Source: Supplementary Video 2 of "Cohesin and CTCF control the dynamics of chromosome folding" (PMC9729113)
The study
The authors film chromosomal locations in living mouse embryonic stem cells and test how the cohesin complex and binding sites for the protein CTCF affect their motion, comparing the data with polymer simulations.

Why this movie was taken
It is a representative example of the two-colour recordings. Two operator arrays were inserted 150 kb apart on the same copy of chromosome 15, each flanked by three CTCF sites (3xCTCF) in convergent orientation. LacO is bound by LacI-eGFP (green) and TetO by TetR-tdTomato (magenta); overlap appears white. Diffuse colour is background fluorescence in the nucleus. Left: wider view, scale bar 5 µm. Right: magnified composite, green only and magenta only, scale bars 2 µm. Images are deconvolved maximum projections of z-stacks, so depth is not visible. The caption gives 30 s intervals over 1 h; the printed clock reads 00:00 min in both the first and last frames, so it may not be reliable.

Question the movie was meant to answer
How does the distance between the two labelled sites behave over time?

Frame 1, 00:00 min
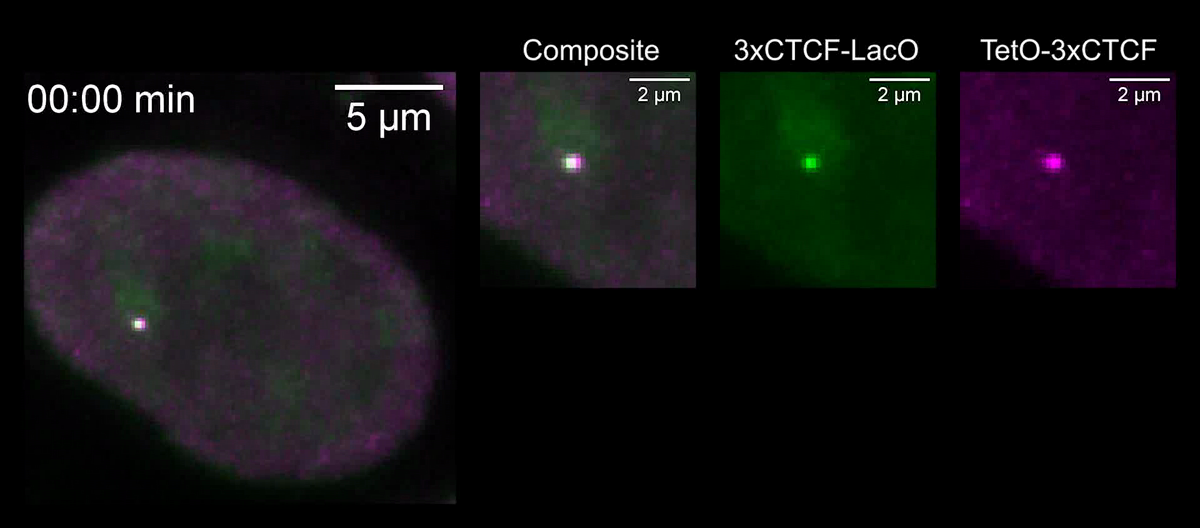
This embryonic stem cell nucleus carries a short stretch of chromosome 15 tagged at two points 150 kb apart, so the distance between the tags reports how the intervening chromatin is folded. LacI-eGFP binds the LacO array and TetR-tdTomato binds the TetO array, while unbound repressor probably supplies much of the diffuse nuclear signal. Chromatin is a flexible polymer jostled by thermal and active forces, so its ends should wander apart and together. From other work, cohesin reels in DNA to grow loops and tends to stall at CTCF bound in convergent orientation. The triple CTCF sites beside each array should therefore favour a loop that holds the tags close until cohesin releases or CTCF unbinds. The experiment asks how often such proximity arises and how long it lasts.

Right now the locus is compact: each repressor marks one focus, and the two overlap almost completely, with a TetR-tdTomato offset of only about 0.1 µm to one side. The smooth, intact nucleus indicates interphase. The locus lies beside a diffuse LacI-eGFP-rich patch, near a larger central region poor in both repressors. No nucleolar or heterochromatin marker is present, so either could be a nucleolus, and the patch could instead be heterochromatin. A cohesin loop would explain the overlap, but so would a chance encounter, or separation in depth hidden by the projection. One frame cannot distinguish these; persistence over time will be more informative.

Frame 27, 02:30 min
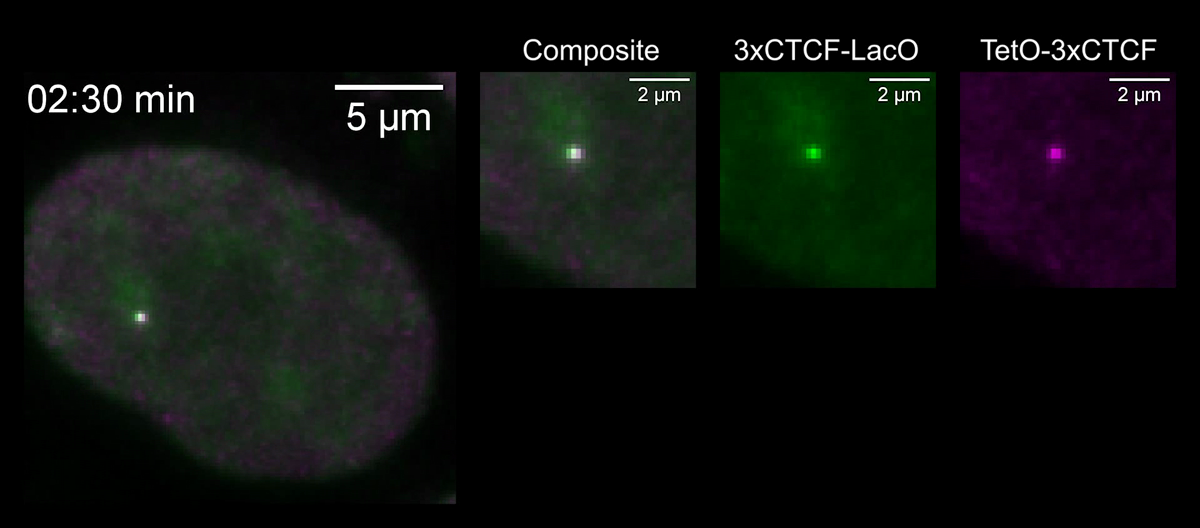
The 150 kb segment stays compact: in this projection, LacI-eGFP and TetR-tdTomato still mark almost coincident foci, and they did not visibly separate over these two and a half minutes. The TetR-tdTomato offset stays at about 0.1-0.15 µm, well under the width of a focus and too little to count as opening.

The two arrays instead travel together, shifting about 0.3 µm toward the LacI-eGFP-rich patch, mostly within the first minute. The nuclear outline also shifts slightly, so whole-nucleus movement probably adds to local chromatin jostling. Shared motion like this says little about folding, whereas their separation is what reports it.

Persistence makes a momentary encounter less likely and fits a loop held by cohesin at the convergent CTCF sites. It does not prove one, because slowly relaxing or partly extruded chromatin can also stay close for minutes. TetR-tdTomato dims at 02:30 in both focus and nucleoplasm; the drop comes within one interval, so a fluctuation in imaging or processing is likelier than gradual bleaching or repressor leaving TetO.

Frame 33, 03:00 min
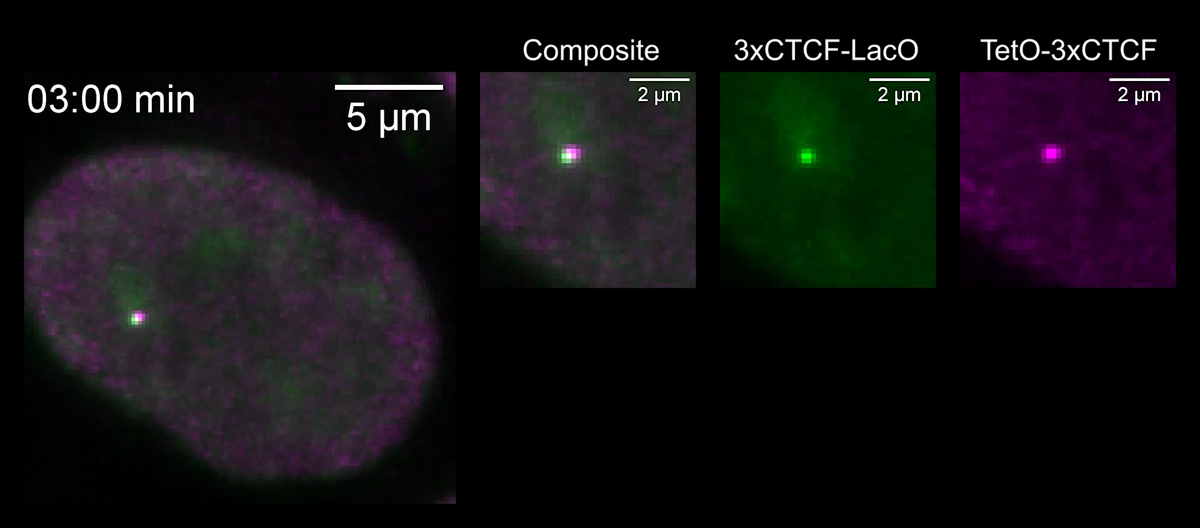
The 150 kb segment remains compact, but its two ends no longer move quite in step. In the projection, the LacO array shifts about 0.2 µm and the TetO array roughly half that in the same general direction, so their foci change from almost coincident to overlapping with a small offset of about 0.15-0.2 µm. The differing displacements mean that nuclear drift alone cannot explain the offset.

This is probably local chromatin jostling rather than the segment opening. Even if cohesin stalled at CTCF holds the loop base together, each array is joined to it by flexible chromatin and can swing on its own, and residual misregistration between channels could add to the offset. An unlooped segment beginning to relax would look the same at first, so later time points matter.

TetR-tdTomato brightens again in both focus and nucleoplasm, so TetO occupancy did not change and the dimming at 02:30 was confined to a single view.

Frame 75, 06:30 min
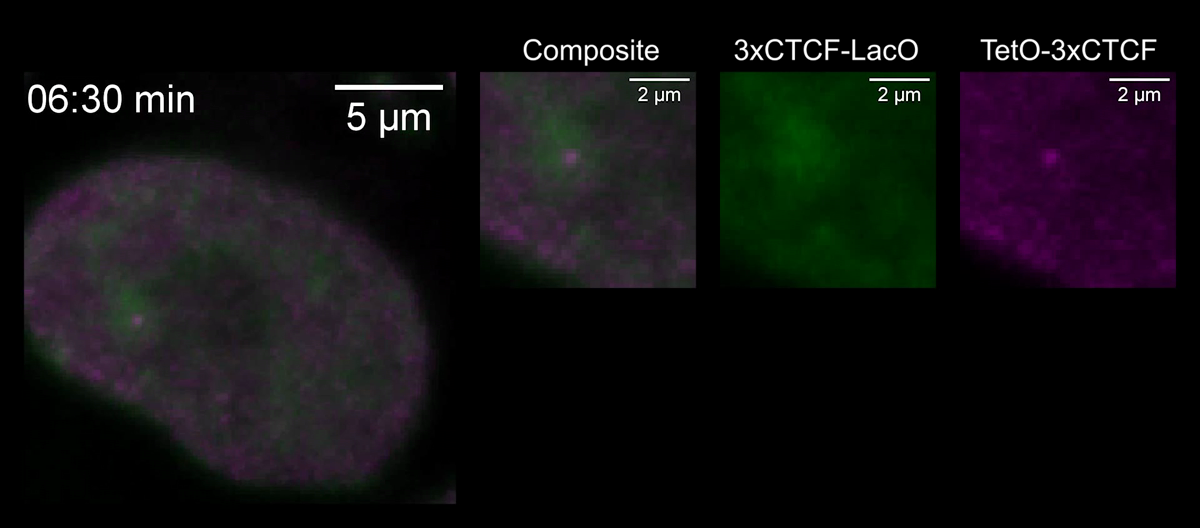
The 150 kb segment stays compact through 06:00. The LacO and TetO arrays overlap throughout, and their offset changes slightly in direction without growing beyond about 0.2 µm. They move together, about 0.3 µm away from the LacI-eGFP-rich patch within the first 30 seconds, then about 0.4 µm sideways by 04:00, and gradually back. The patch and nuclear outline do not make the sideways step, so local chromatin motion probably carries the pair. The offset noted at 03:00 was therefore a fluctuation, not the start of relaxation. Several more minutes of proximity fit a cohesin loop stalled at CTCF, though a partly extruded or simply compact segment remains possible.

At 06:30 the LacI-eGFP focus is no longer detectable and TetR-tdTomato leaves only a faint spot near the same place. Both fade within one interval as the nucleoplasm blurs and the nuclear outline shrinks slightly, so the nucleus has probably moved axially out of the imaged depth. Two different repressors unbinding at once is unlikely. The unequal fading could reflect an axial offset between the arrays or between channels, so their separation cannot be judged here.

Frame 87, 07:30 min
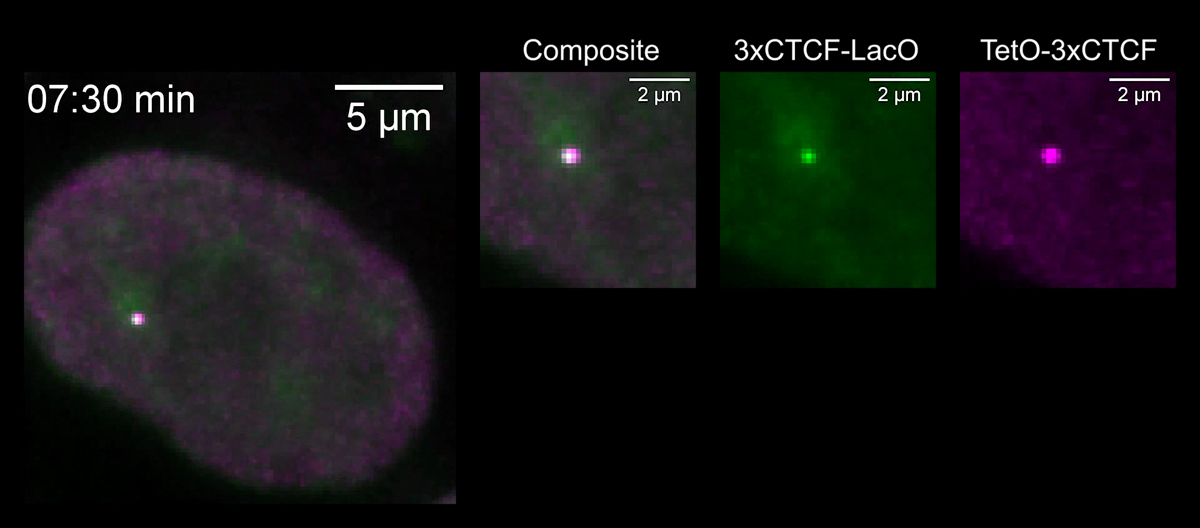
The 150 kb segment is still compact. By 07:00 LacI-eGFP and TetR-tdTomato again mark bright foci in nearly the same place beside the LacI-eGFP-rich patch, and they stay almost coincident at 07:30, with an offset of only about 0.1 µm. Between these two time points the arrays shift together by roughly 0.15 µm, the same small shared jostling as before.

Both foci recover within one interval, just as the nucleoplasm sharpens and the nuclear outline regains its extent. This supports a brief loss of focus at 06:30 rather than repressors leaving and refilling their arrays; the quick reversal makes a transient focus error at least as likely as the axial nuclear movement I suggested.

The 06:30 frame is therefore a gap in the distance record. Proximity on both sides of it fits a cohesin loop held at CTCF throughout, but brief separation and return, or compact chromatin without a completed loop, remains possible.

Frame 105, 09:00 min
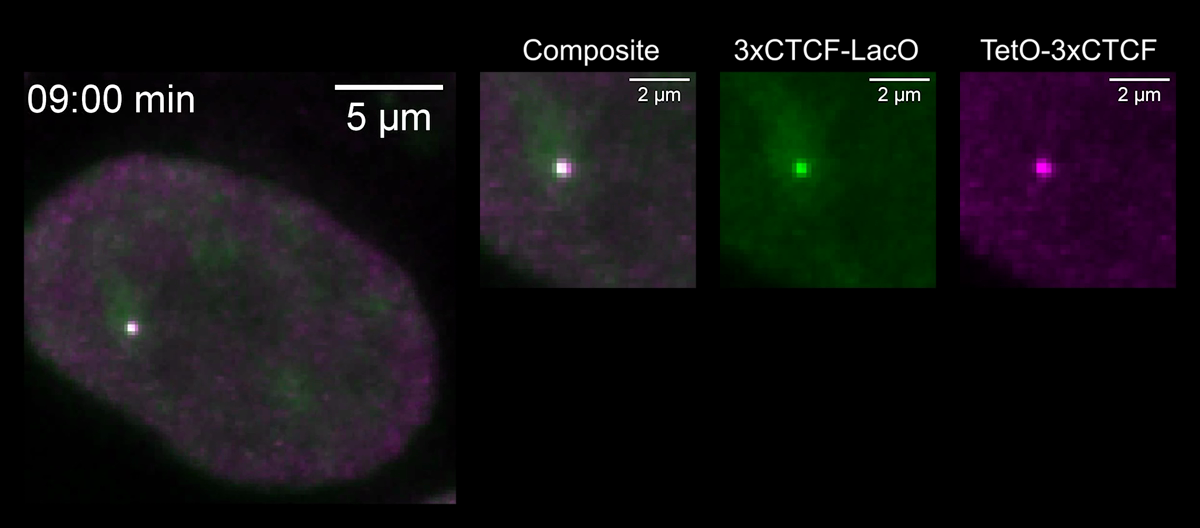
The 150 kb segment is still compact, and its two ends keep travelling as a unit. The LacO and TetO foci overlap in every time point from 07:30 to 09:00. The TetO offset stays within roughly 0.1-0.2 µm and changes direction, lying above LacO at 08:30 and slightly to its side at 09:00. An offset that turns without growing fits flexible chromatin swinging around a close pair better than steady opening.

The locus jiggles by about 0.2 µm until 08:30, then both arrays jump together by about 0.5 µm in 30 seconds, the largest shared step so far. The nuclear edge shifts the same way but by less, so nuclear movement probably accounts for part of the jump and local chromatin motion for the rest.

The pair staying together through this step suggests the segment moves as one compact domain. That fits a cohesin loop held at CTCF, but neighbouring chromatin can also move coherently without one.

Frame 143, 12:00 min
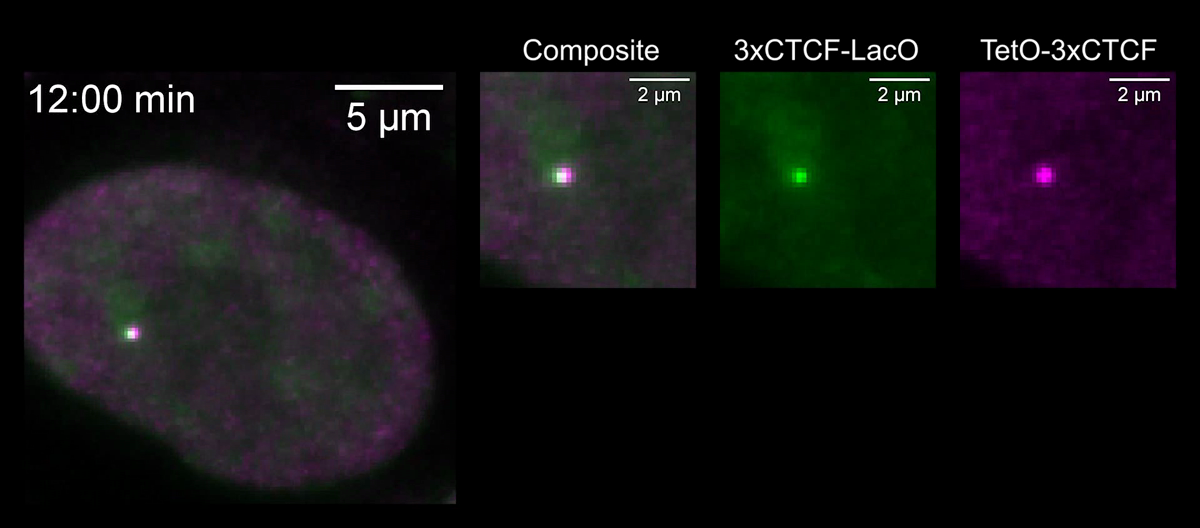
The 150 kb segment remains compact through 12:00, so apart from the gap at 06:30 the two ends have now been close in every sampled view. The TetO array swings to about 0.2 µm from LacO at 10:00 and stays at roughly 0.15-0.2 µm afterwards, the foci overlapping throughout. The change is a fraction of the focus width and does not grow, so it is not opening.

The pair also moves together, by about 0.4 µm between 10:30 and 11:00 and 0.3-0.4 µm sideways by 12:00. The nuclear outline shows no matching sideways shift in that last step, so local chromatin motion probably carries both arrays.

Live imaging of locus pairs joined by CTCF-anchored loops has given contacts of roughly 5-30 minutes (PMC12315716), so twelve minutes of proximity is plausible for one cohesin-held loop. Successive loops, or a compact segment still being extruded, could look the same.

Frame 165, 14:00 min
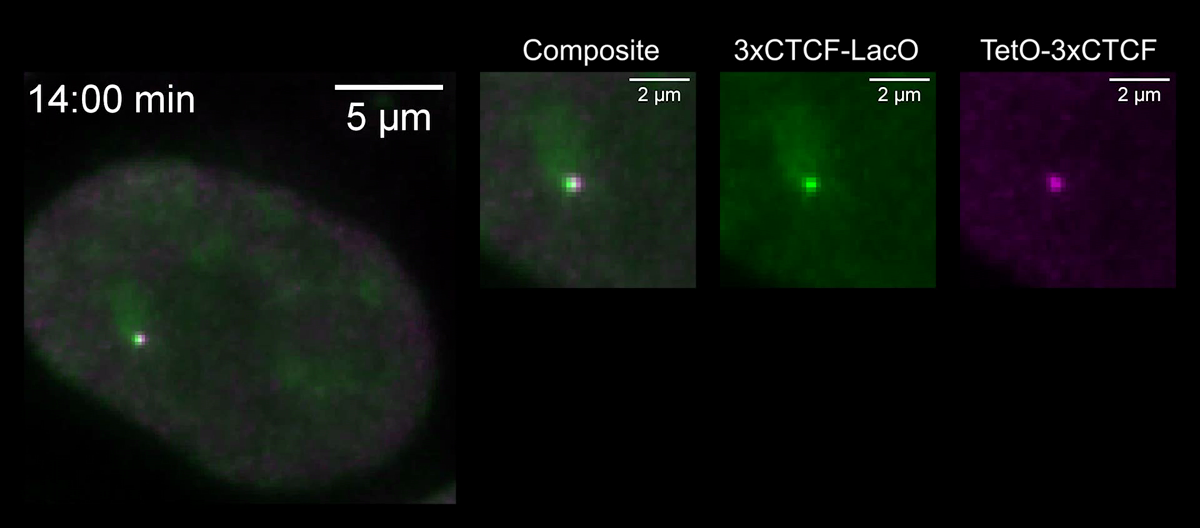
The 150 kb segment stays compact while the whole locus relocates locally. LacO and TetO overlap in every view, with the TetO offset staying at about 0.1-0.2 µm, so both arrays travel together by roughly 0.4-0.5 µm, away from the main body of the LacI-eGFP-rich patch. Most of this comes in two steps, about 0.3 µm sideways by 13:00 and 0.2-0.3 µm by 14:00. The nuclear outline changes shape slightly but does not shift the same way, so regional chromatin motion is the likelier cause.

The patch now stretches further toward the locus, suggesting that the surrounding region deforms or moves with it. If the patch is a nucleolus, that link could be more than chance, since chromosome 15 carries ribosomal genes in many mouse strains.

TetR-tdTomato dims at 14:00 in focus and nucleoplasm alike, so array occupancy need not have changed. Continued proximity still fits a cohesin-held loop without proving one.

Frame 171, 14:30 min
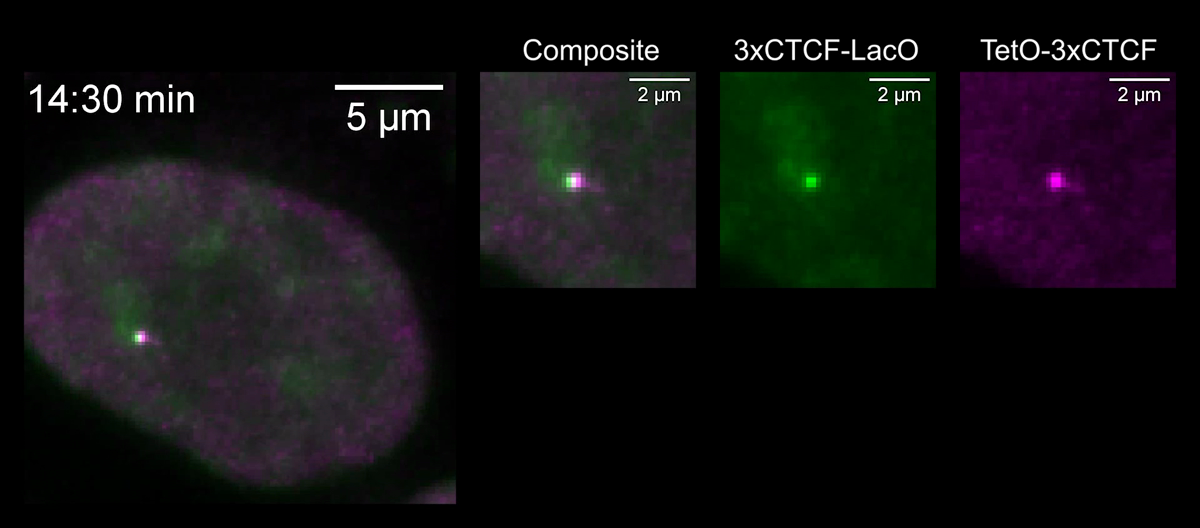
The 150 kb segment stays compact, and the locus pauses after its recent relocation. The LacO and TetO foci still overlap, with an offset of just under 0.2 µm that has not changed since 14:00, and both shift by less than 0.1 µm. The stepwise drift has therefore not continued over this interval, as expected if chromatin jostles within a confined region instead of being steadily pulled.

The TetO focus gains a faint tail reaching roughly 0.8 µm away from LacO, with no matching LacI-eGFP tail. The compact TetO peak stays beside LacO, so this is not evidence that the ends separated. The tail might come from array motion while the z-stack was collected, or from a briefly extended part of the array, but with TetR-tdTomato brighter across the nucleoplasm it could also be background. Only its persistence would make it meaningful.

Focus and nucleoplasm brighten together, supporting the earlier view that the dimming at 14:00 did not reflect repressor leaving TetO.

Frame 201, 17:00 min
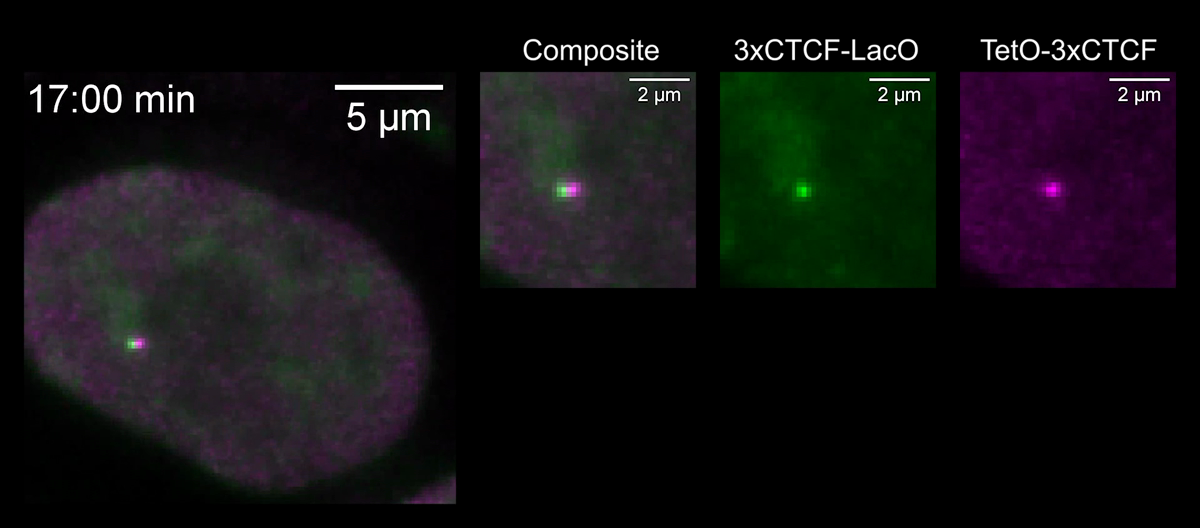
The 150 kb segment tightens and then loosens slightly. LacO and TetO foci go from a roughly 0.15 µm offset at 15:00 to almost coincident at 16:00-16:30. By 17:00 they lie about 0.3 µm apart, the widest separation so far, though the foci still touch. The LacO array makes most of this last move, shifting about 0.25 µm within 30 seconds while TetO barely moves, so nuclear drift cannot explain it.

This could be flexible chromatin swinging beside an intact loop, or the first relaxation after cohesin or CTCF releases. One time point cannot separate these, and the earlier 0.2-0.25 µm excursion reversed quickly; sustained or growing separation would favour release.

Until 16:30 both arrays also shift together by about 0.3 µm, and the upper nuclear edge moves the same way, so whole-nucleus movement probably contributes. The TetO tail is gone by 15:00, so it gives no evidence of a lasting extension.

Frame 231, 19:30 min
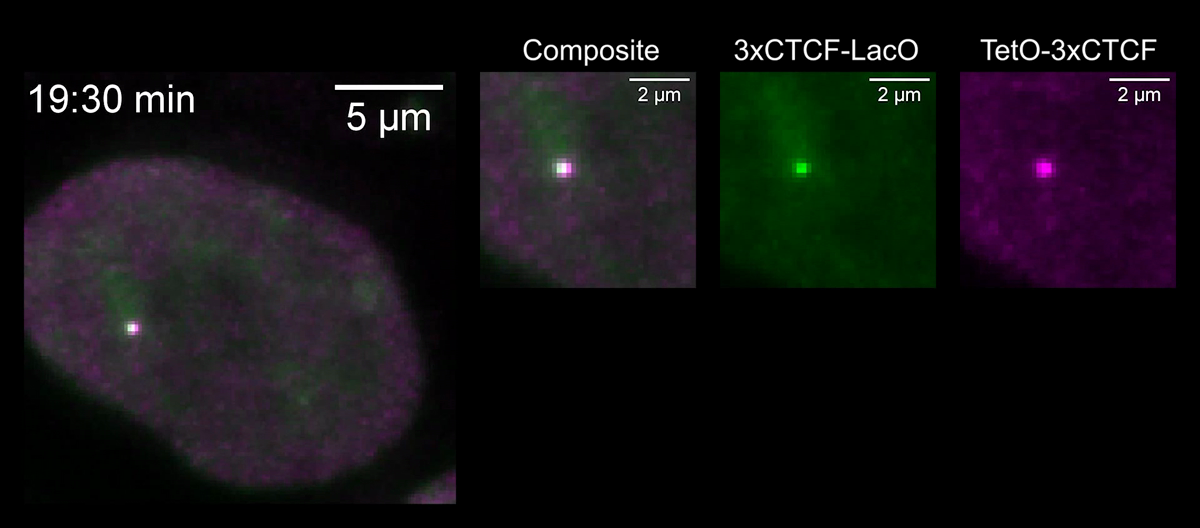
The widening at 17:00 was transient. By 17:30 the LacO and TetO foci overlap again at about 0.1 µm, and they stay within roughly 0.1-0.15 µm through 19:30. Both arrays contribute to closing the gap, each moving about 0.1 µm toward the other within 30 seconds while sharing a shift of about 0.3 µm. So rapid a return favours flexible chromatin swinging near a still-compact pair over relaxation after cohesin or CTCF release. A short opening followed by renewed contact is also possible, since 30-second sampling could miss it.

The reunited arrays then travel together by about 0.5 µm more in the direction of the LacI-eGFP-rich patch, with pauses and a small reversal at 19:00. The patch and the upper and lower-left nuclear edges shift the same way, so movement or deformation of the whole nucleus probably accounts for much of this displacement. Their preserved proximity remains the evidence relevant to folding: it fits a persistent CTCF-anchored loop, but also successive loops or ongoing extrusion.

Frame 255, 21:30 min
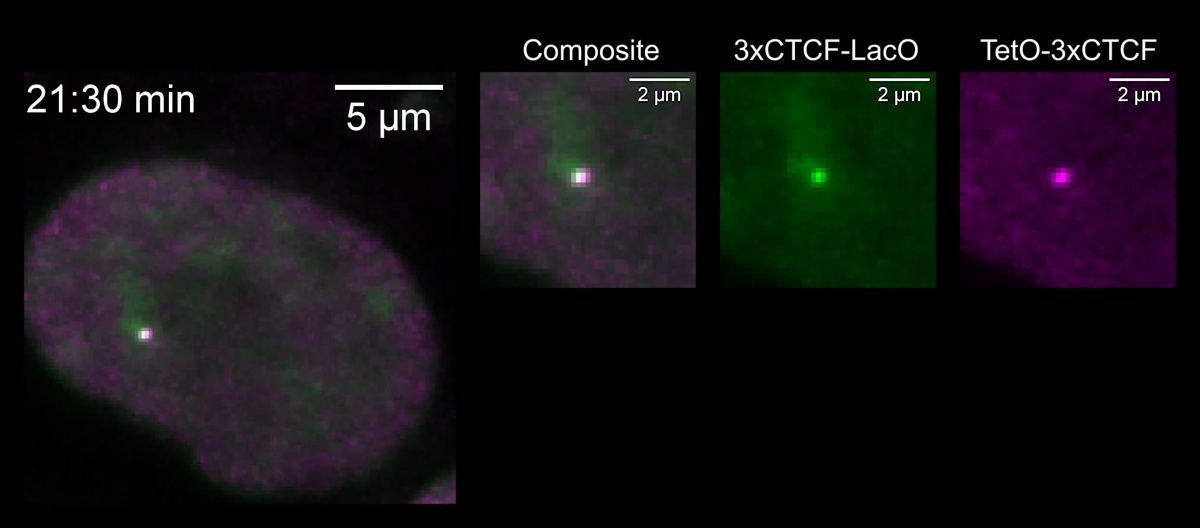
The 150 kb segment stays compact while most of its movement now comes from the nucleus as a whole. The LacO and TetO foci overlap in every view, the offset rising to roughly 0.2 µm at 20:30 and falling to about 0.1 µm by 21:30, so the wider gap at 17:00 has not recurred.

Both arrays advance about 0.3 µm by 20:00 and again after 21:00. The LacI-eGFP-rich patch and the far nuclear edge move the same way at about the same times, which suggests that the nucleus is shifting or deforming and carrying the locus along. In between, the pair moves about 0.2 µm across that direction and back with no clear nuclear counterpart, probably local chromatin jostling.

In other live imaging of mouse embryonic stem cells, loop anchors stayed in proximity for about 5-45 minutes at a time (PMC12695666). Proximity here, now over 21 minutes apart from the unreadable 06:30 view, lies within that range, consistent with one long-lived loop or several in succession.

